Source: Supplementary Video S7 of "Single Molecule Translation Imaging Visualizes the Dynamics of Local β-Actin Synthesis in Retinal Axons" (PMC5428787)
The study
The authors image cultured Xenopus laevis retinal ganglion cell growth cones expressing Venus fused to β-actin with its 5′ and 3′ UTRs. Existing fluorescence is bleached; each newly made Venus should then flash briefly before bleaching, so a flash is read as one translation event. They test the guidance cue Netrin-1.

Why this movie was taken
It is the translation-inhibitor control, a growth cone pre-incubated for 30 min with puromycin and given Netrin-1. Left tile: Venus fluorescence outline image (green), taken before recording. Middle: raw recording with the outline in white. Right: localized flashes (magenta), plotted cumulatively. Bottom: histogram of detected flashes against time in seconds. The clock runs from 00:00 to 02:09 (min:s); exposure was 200 ms. The protocol gives 60 s of baseline before Netrin-1, but the moment of addition is not marked here. The length of the scale bar is not stated for the movie.

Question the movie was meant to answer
When, where and how often do Venus flashes appear in a growth cone given Netrin-1 after puromycin, and does their rate change over time?

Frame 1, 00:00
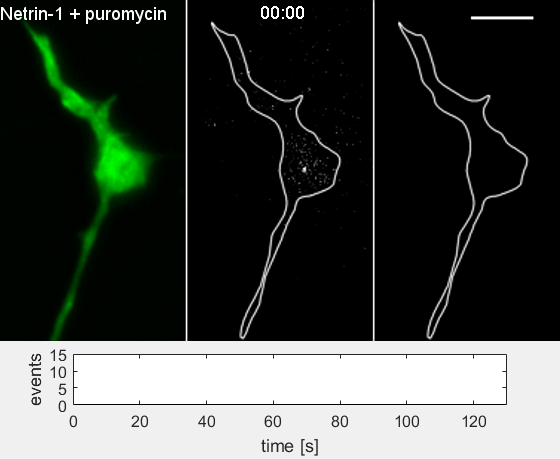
A retinal ganglion cell axon ends here in a growth cone, the motile tip that steers the axon by remodelling actin. The swollen Venus-rich region is probably the growth cone's main body, with the thin process below likely the axon shaft and the tapering extension above a forward protrusion. In other work, Netrin-1 acting through its receptor DCC stimulates local translation of β-actin mRNA, which is delivered to axons through its 3′ UTR. The Venus-β-actin reporter carries both UTRs, so it should follow that regulation. Puromycin enters ribosomes as an aminoacyl-tRNA mimic and releases unfinished chains. After 30 min, few new proteins should reach fluorescence, although Venus made earlier but maturing late could still flash. The experiment asks whether Netrin-1 can raise the flash rate under this block.

At 00:00 the pre-recording image shows ample Venus-β-actin throughout the cell, whereas the raw recording is nearly dark, consistent with bleaching of that existing pool. One bright spot and many faint specks remain in the swollen body. They could be residual unbleached Venus, autofluorescence or a new molecule; specks outside the outline show that background contributes. No event has been plotted or counted, so there is no translation rate yet, and this should be the pre-Netrin baseline.

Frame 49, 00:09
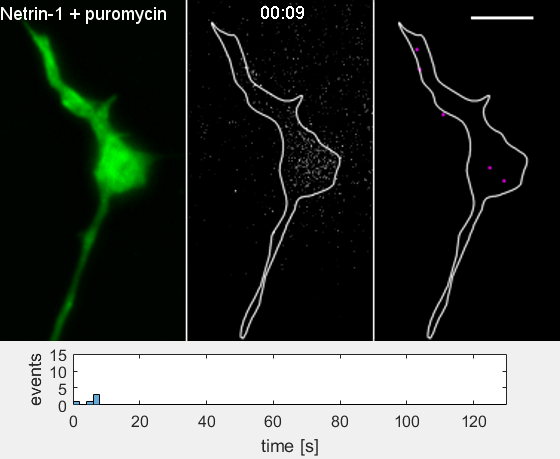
A few Venus molecules become detectable despite puromycin: five flashes are counted in the first 9 s, one in the opening bin, then one and three in the bins covering about 4 to 8 s. The first localization coincides with the bright spot noted at 00:00, which is gone by 00:01. That brief life fits a Venus molecule lighting up and bleaching, but a last survivor of the bleached pool would look the same.

Two events lie in the swollen body and three along the forward protrusion or its base, some right on the outline; none lies in the shaft. Puromycin cuts chains short but should not stop finished Venus from maturing its chromophore, so late maturation, incomplete block or false detections could each contribute. The faint specks thicken at 00:09 both inside and outside the cell without adding counts, so that rise is background, not synthesis. Five events are too few to call a rising rate, and by protocol this is still pre-Netrin baseline.

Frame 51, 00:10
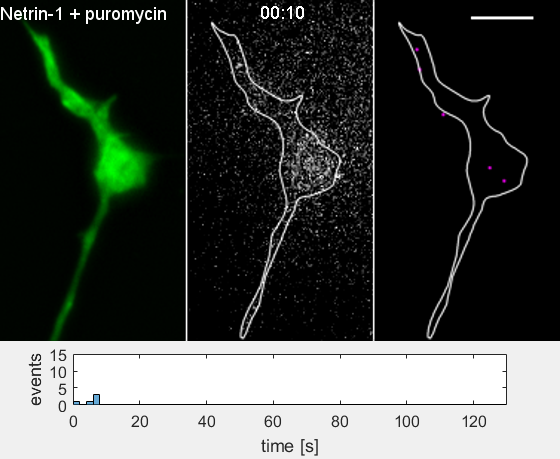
The growth cone yields no newly counted Venus-β-actin molecule in this second; the total stays at five and the latest bin, about 8 to 10 s, is empty. The sudden brightening of the raw recording is not a burst of synthesis, because specks multiply across the bare substrate as well as the cell. Making a fusion of roughly 600 amino acids, then maturing its chromophore, should also take far longer than a second. The authors' companion growth cones, one given Netrin-1 alone and one only culture medium, brighten in the same way within 8–13 s of their recordings, so this is probably a shared change in illumination or focus, or a handling disturbance, and not an effect of puromycin or Netrin-1.

The brighter view does show that the swollen body holds more diffuse signal than its surroundings, so the earlier "background" reading needs refining: part of it belongs to the cell, probably residual Venus or autofluorescence where the cytoplasm is thickest. Small clusters in the forward protrusion and at the body's outer edge were not localized as events, so they cannot be taken as translation. By protocol this remains pre-Netrin baseline, although a jolt shared by all three recordings could conceivably mark solution being added.

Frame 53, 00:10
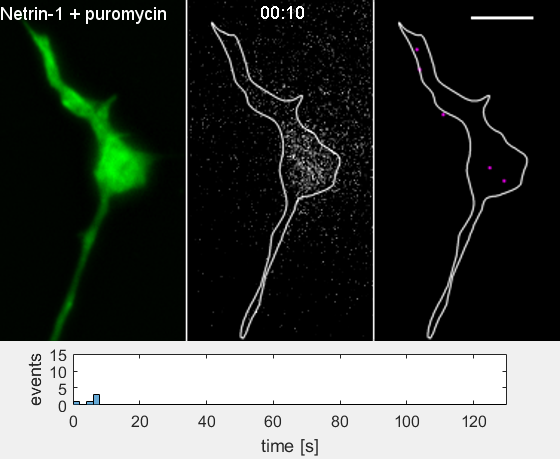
The growth cone yields no new counted Venus-β-actin molecule within this same second, and the total stays at five. The small clusters in the forward protrusion and at the body's outer edge have vanished without being localized. Such brief signals could be noise or a molecule bleaching below the detection threshold, so they add no evidence for synthesis.

Specks thin out over the bare substrate, most clearly beside the shaft, while the swollen body keeps its diffuse signal. This strengthens the view that part of the signal is cellular, probably residual Venus or autofluorescence in the thickest cytoplasm. Some specks still spread past the body's outer margin, perhaps from uneven illumination, out-of-focus light or thin membrane missed by the outline. A sub-second change this broad is too fast for protein synthesis or turnover, so puromycin's effect cannot be judged from it. By protocol, Netrin-1 has not yet been added.

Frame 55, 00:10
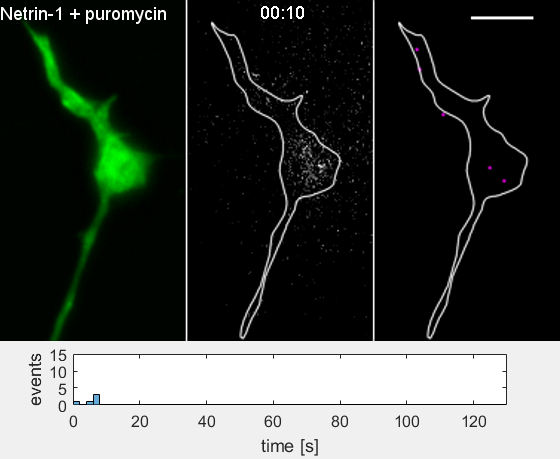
The growth cone still adds no counted Venus-β-actin molecule, and the total stays at five. One compact bright cluster does stand out in the swollen body, near its outer margin and apart from the two events plotted there. This is the kind of signal a newly fluorescent Venus molecule would give, but it has not been localized. It could equally be a residual molecule, a chance overlap of noise or a patch of autofluorescence, and one sighting cannot show the abrupt on-and-off expected of a single molecule.

The haze keeps fading over bare substrate and cell alike, leaving the body's centre as the main diffuse source. Because the substrate dims too, this is mostly falling background or illumination rather than Venus-β-actin bleaching or being degraded. The signal that remains supports a residual cellular contribution. Neither change tests puromycin's block, and by protocol Netrin-1 is still absent.

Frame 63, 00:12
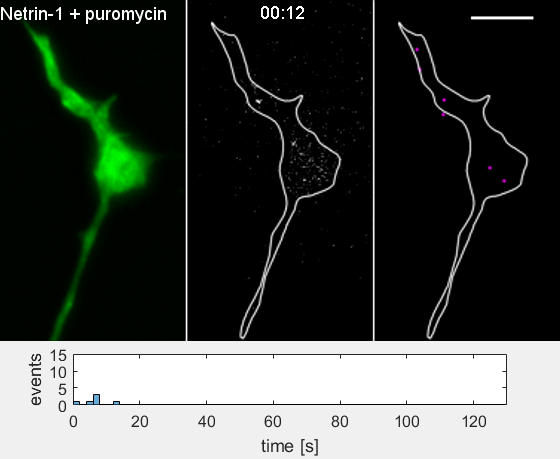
The growth cone gives its sixth counted Venus-β-actin flash, at the base of the forward protrusion, just inside the edge and close to an earlier event. A compact spot appears abruptly there in less than a second, matching the newly plotted point and the single count in the bin covering about 12 to 14 s. The sudden onset fits one Venus completing chromophore maturation. Its chain was probably finished before puromycin acted or escaped the block, though a residual Venus recovering from a dark state could look the same. Its disappearance has not yet been seen.

The cluster noted near the body's outer margin at 00:10 is gone without being counted, and another spot at the opposite edge came and went equally briefly, so neither counts as translation. Haze keeps thinning over the substrate while the body retains its signal, supporting residual cellular fluorescence. Four of six events now lie along the protrusion or its base, too few to show preferred synthesis there. By protocol, this sparse activity is still pre-Netrin baseline.

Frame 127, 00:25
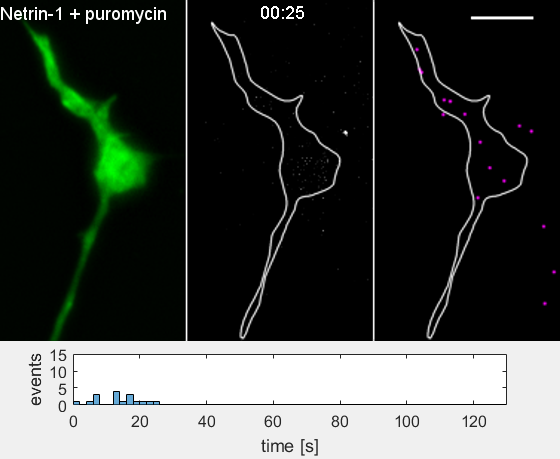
The growth cone continues to show only sparse Venus flashes, and many new detections cannot be local β-actin synthesis. The total rises from six to 17, with four counts in the 12–14 s bin, three at 16–18 s and one in each other 2 s bin to 26 s. This is no sustained rise, and Netrin-1 should still be absent.

Five of the 11 new events lie on bare substrate, including compact spots at 00:23 and 00:25. They are probably impurities, shed fluorescent material or false detections, though thin unseen filopodia could explain those closest to the body. The histogram includes them, so its count overstates flashes within the cell.

The sixth flash goes dark within half a second, returns at 00:13 and goes dark again; a brighter spot then appears beside it at 00:14 and is gone within a second. This site alone gives three counts in under 2 s, the pattern expected of a blinking Venus counted repeatedly, though two neighbouring molecules would look similar. Another spot at the body–shaft junction, seen at 00:20, is gone by 00:23, fitting single-molecule bleaching without proving new synthesis. The body's diffuse signal falls to about half its opening level, probably as residual Venus or autofluorescence bleaches.

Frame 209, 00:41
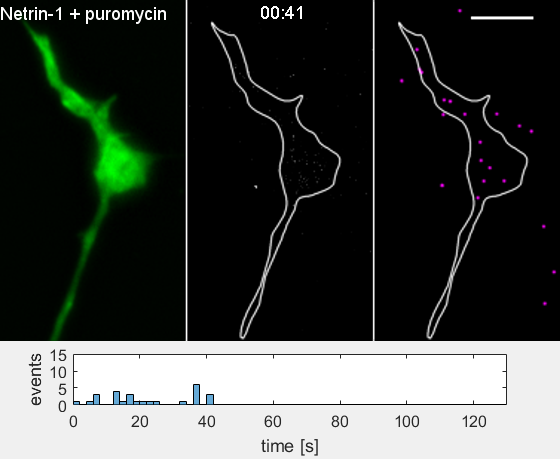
The growth cone adds only two newly plotted Venus flashes, both in the swollen body: one in the 32–34 s bin and one at 36–38 s. After about eight seconds with no counts, the total climbs from 17 to 27, but this cluster is poor evidence for a burst of β-actin synthesis. Four of the six new positions lie on bare substrate, although the one just beyond the notch beside the small spike could belong to an untraced filopodium. Only one of the six counts in the tall 36–38 s bin lies within the cell.

The three counts at 40–42 s add no clear new position. They come from a spot on bare substrate beside the body, which lights at 00:36, is dark from 00:37 to 00:39, then shines again at 00:40–00:41. An emitter that reappears like this is probably blinking and being counted repeatedly, so counts cannot be equated with molecules or completed proteins.

The body's residual haze persists. Sparse flashes inside the cell remain compatible with puromycin's block, and by protocol Netrin-1 is still absent.

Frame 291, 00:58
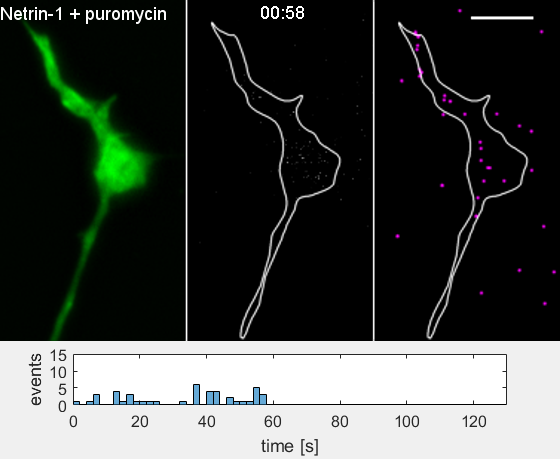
The growth cone ends its nominal baseline with irregular clusters of Venus flashes but no sustained rise. The count climbs from 27 to 45: five more by 44 s, one or two per bin from 46 to 54 s, then eight between 54 and 58 s. By protocol this last cluster precedes Netrin-1, so a similar later bump could not by itself be credited to the cue.

New cell-associated points lie near the protrusion's tip, along its edge, at its base, in the swollen body and, for the first time, on the upper shaft. A bright flash in the body at 00:55 is nearly gone by 00:56. Near the protrusion's tip one spot lights at 00:51, 00:52 and again at 00:54, and each return is counted. That could mark a local translation site, but under puromycin repeated blinking of a surviving Venus is more likely, and there are fewer distinct new positions than counts.

At least five new points lie off the cell, one just past the body's margin. The bright off-cell emitter at 00:41 is dark by 00:44, supporting a bleaching or blinking contaminant. The body's faint haze persists, so residual Venus or autofluorescence remains.

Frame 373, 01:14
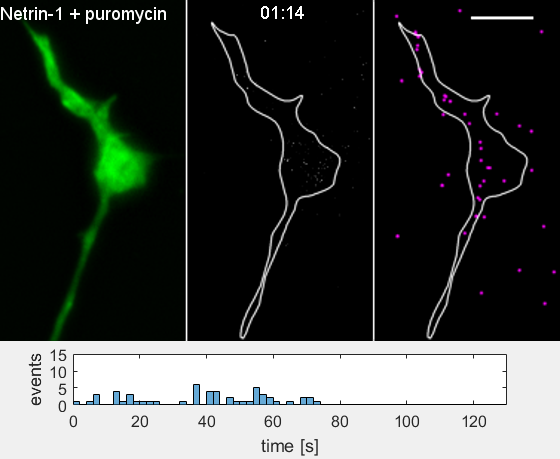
The growth cone shows no early rise in Venus flashes after the nominal Netrin-1 addition. The total reaches 54, with two counts at 58–60 s and seven in the next 14 s. That is about 0.5 per second, against about 0.8 during the baseline minute. The unmarked addition time and small numbers make the dip inconclusive.

This agrees with puromycin preventing a response, but 14 s is a weak test: in other work on these growth cones, newly made β-actin is reported as detectable from 1–2 min of Netrin-1 (PMC6139529), and Venus matures over minutes, with a half-time near 20 min for mVenus in yeast (PMC8938947). Flashes this early more likely report chains finished earlier, or reactivated Venus.

New cell-associated points lie in the body, around the protrusion's base, at the body–shaft junction and on the upper shaft, so no single site dominates. Two almost overlap older points, again suggesting blinking or recounting, although nearby synthesis could give the same pattern. At least three others fall off the cell, one of them a spot beside the body that stays lit from 01:11 to 01:13 and is counted twice. The body's faint, fluctuating haze shows no sustained recovery of Venus-β-actin.

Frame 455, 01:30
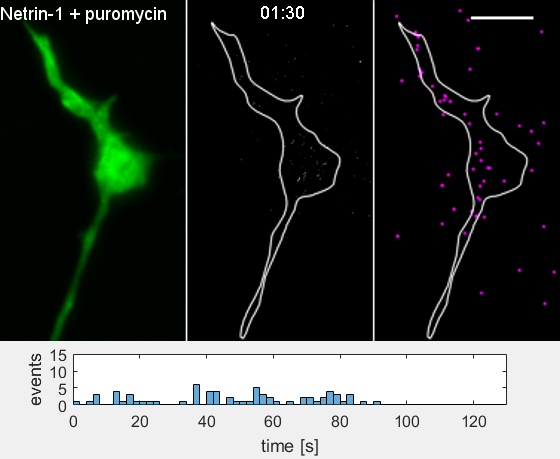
The growth cone itself gives only a few Venus flashes, and most of the new counts come from bare substrate, so there is still no response to Netrin-1 under puromycin. The total rises from 54 to 69: thirteen counts fall between 74 and 84 s, then only two by 01:30. Just four of those thirteen lie within the cell, so this cluster is not a burst of β-actin synthesis. About 22 counts in the nominal 30 s after addition, 0.7 per second, is close to the baseline 0.8, so the earlier dip was probably chance.

Seven of about twelve newly plotted positions are off the cell. One bright off-cell spot persists from 01:19 to 01:20 and is counted several times before it is gone at 01:22. The cell-associated flashes are scattered along the protrusion, in the body and at the body–shaft junction. The last, at the protrusion's base at 01:30, appears suddenly beside older points and is gone within a second. A faint cluster near there at 01:22 is not counted. Under puromycin, reactivated or late-maturing Venus is a likelier source than local synthesis, but repeated completion at the base cannot be excluded.

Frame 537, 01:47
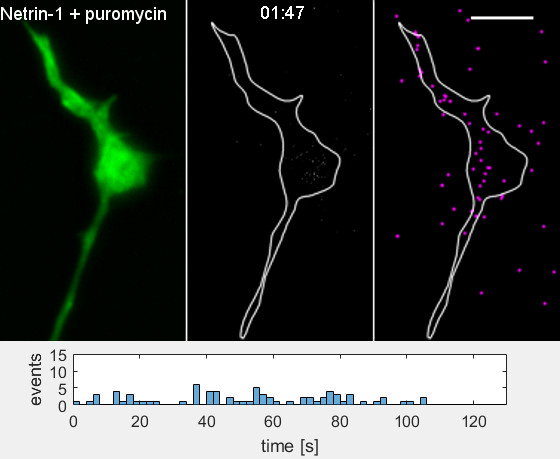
The growth cone stays quiet, with only six more counts in 17 s (0.35 per second) and none between 94 and 98 s. That brings the total to 75, with 28 in the nominal 47 s after Netrin-1: 0.6 per second against a baseline of 0.8. Venus flashes are thinning rather than rising, as expected if puromycin prevents Netrin-1-driven β-actin synthesis. The fall could equally reflect continued illumination exhausting surviving or late-maturing Venus, and minutes-long maturation could still hide a response.

Five of the six counts are cell-associated. The two at 92–94 s match a nearly touching pair of points on the body's lower edge, so one Venus was probably counted twice. The brightest flash lights in the upper body at 01:43, beside a point plotted a second or two earlier, and is gone by 01:44. Its abrupt, sub-second life fits a single Venus lighting up and bleaching, whether matured late, reactivated or escaped from the block. An almost equally bright spot at 01:44 sits on bare substrate and behaves the same way, so brightness and brevity alone do not identify translation. The body's faint haze persists without sustained recovery, giving no sign of a refilling Venus-β-actin pool.

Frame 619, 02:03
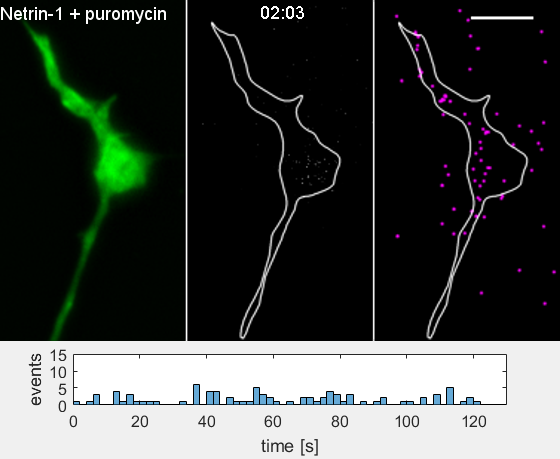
The growth cone shows another brief cluster of Venus flashes but still no sustained response to Netrin-1 under puromycin. Twelve counts in 16 s (about 0.75 per second) bring the total to 87, so the earlier "thinning" reading was premature, and exhaustion of fluorescent Venus is less likely to explain the lull. The nominal post-Netrin rate is now about 0.6 per second against a baseline of 0.8, and the peak of five at 112–114 s does not exceed the baseline peak of six.

Two or three of that peak's counts come from the protrusion's base, where small spots flicker on and off between 01:49 and 01:54 among older points and are gone by 01:55; two others lie on bare substrate. Repeated synthesis at one site could produce this, but with translation blocked, a blinking surviving Venus counted several times is more likely.

A brighter flash lights in the upper body at 01:58, beside points plotted at 01:42–01:44, and is counted twice, so this is a second recurring site. One more point lies lower in the body and one on its outer edge. Four new positions lie on bare substrate, including a bright spot beyond the body's tip at 02:01. The body's haze only flickers, so the Venus-β-actin pool shows no clear refilling, though a minute may be too short.

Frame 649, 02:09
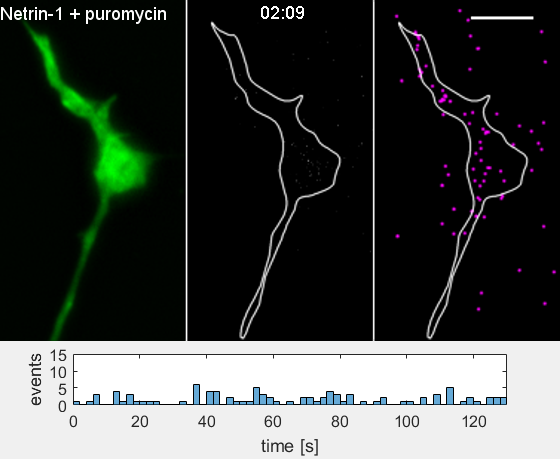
The growth cone ends the recording with sparse Venus flashes and no sustained response to Netrin-1 under puromycin. Three successive 2 s bins of two counts bring the total to 93. The nominal 69 s after addition averages about 0.7 per second against a baseline of 0.8, with no late climb.

Five of the six last flashes lie in the cell. A compact, bright signal in the swollen body at 02:05 is gone by 02:06 and leaves a new point, fitting a single Venus that lights up and bleaches. Others fall along the protrusion and, at 02:07, in the neck between the protrusion's base and the body, too far from older points to be a simple recount. The final pair, at 02:09, lies near the protrusion's tip and at its base beside older points, where blinking or recounting is again plausible. One new point falls on bare substrate beyond the lower shaft, so non-cellular detections continue to the end.

These flashes are probably residual, late-maturing or reactivated Venus plus false detections, though some escaped synthesis remains possible. The flat rate agrees with a translation block, but proving one needs many growth cones given Netrin-1 alone for comparison, and slow maturation could still hide a later response.

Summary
A retinal growth cone steers by remodelling actin. In other work, Netrin-1 stimulates local β-actin translation there. Puromycin releases unfinished chains, so few new Venus-β-actin molecules should appear.

The pre-recording image shows Venus-β-actin filling the growth cone. At 00:00 the raw recording is nearly dark, with faint residual signal in the swollen body. A brightening at 00:09–00:10 covers substrate as well as cell, and companion growth cones given Netrin-1 alone or only medium brighten in the same way at 8–13 s, so it is not synthesis. Sparse flashes then continue: 45 by 00:58, with a lull at about 25–33 s and a peak of six at 36–38 s, of which only one lies in the cell. After the nominal Netrin-1 addition they come in similar clusters, reaching 93 by 02:09; the one at 74–84 s is mostly off the cell. The body's haze falls to about a third of its opening level and never recovers, so the bleached pool does not visibly refill. Several emitters, on and off the cell, switch off and on within seconds and are counted again. Most flashes are probably residual, late-maturing or blinking Venus plus false detections, with some escaped synthesis possible.

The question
The movie answers it partly. Flashes occur throughout, at about 0.8 per second before and 0.7 per second after the nominal addition; counting only cell-associated flashes gives about 0.45 and 0.4, so there is no sustained change. The complete histogram and map at 02:09 show this best. Cell-associated events lie along the forward protrusion, at its base, in the body and on the upper shaft, but not the lower shaft. About 40% of distinct positions are off-cell, so the histogram overstates the cellular rate; even so, flashes are about nine times denser in the cell than on the substrate, so background explains only about a tenth of the cell's positions.

The movie cannot show that puromycin blocked a response. Addition is unmarked, and the early brightening shared by all three movies could conceivably mark it. In other work newly made β-actin is detectable from 1–2 min of Netrin-1 (PMC6139529), so 69 s barely reaches that window. The companion examples do not settle it: total counts fall from 1.5 to 1.1 per second with Netrin-1 alone, where more than half the positions are off-cell, and from 0.5 to 0.4 with medium. Neither shows a lasting rise after 60 s, and one cell per condition cannot separate drug from cell-to-cell variation.

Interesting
1. Flashes crowd repeatedly at the protrusion's base, from 00:12 to 02:09. The crowded patch holds about three times the distinct positions expected by chance, and it is wider (about a fifth of the scale bar) than the scatter of a repeatedly counted off-cell emitter (about a fifteenth). Blinking explains close pairs within seconds, but the whole patch probably involves several molecules or a moving one: a puromycin-resistant translation site, or Venus-β-actin held in a stable actin structure. Clustering is clear; its cause is uncertain. Test by linking repeat localizations, measuring blinking in fixed cells, and imaging β-actin mRNA and ribosomes.

2. Cell flashes follow the axis from protrusion to shaft. Within the body they are three to four times denser in its middle than in its outer lobe, although Venus before bleaching was only slightly brighter there, so they do not simply track the old pool. Protein or mRNA might be concentrated along microtubules, though haze, strongest in the outer lobe, could hide flashes. Moderately sure of the pattern, not the cause. Test with a microtubule label, microtubule disruption and simulated spots added to the recording.

3. The Venus image shows a faint thin process leaving the body's outer tip that the outline omits, yet no flash lies on it; the nearest are clearly to either side. Off-cell flashes are only slightly denser near the cell than far away, so most are probably substrate contaminants or false detections and few are in filopodia. Moderately confident, since filopodia can move after the outline image. Test with a membrane label and cell-free or non-expressing controls.

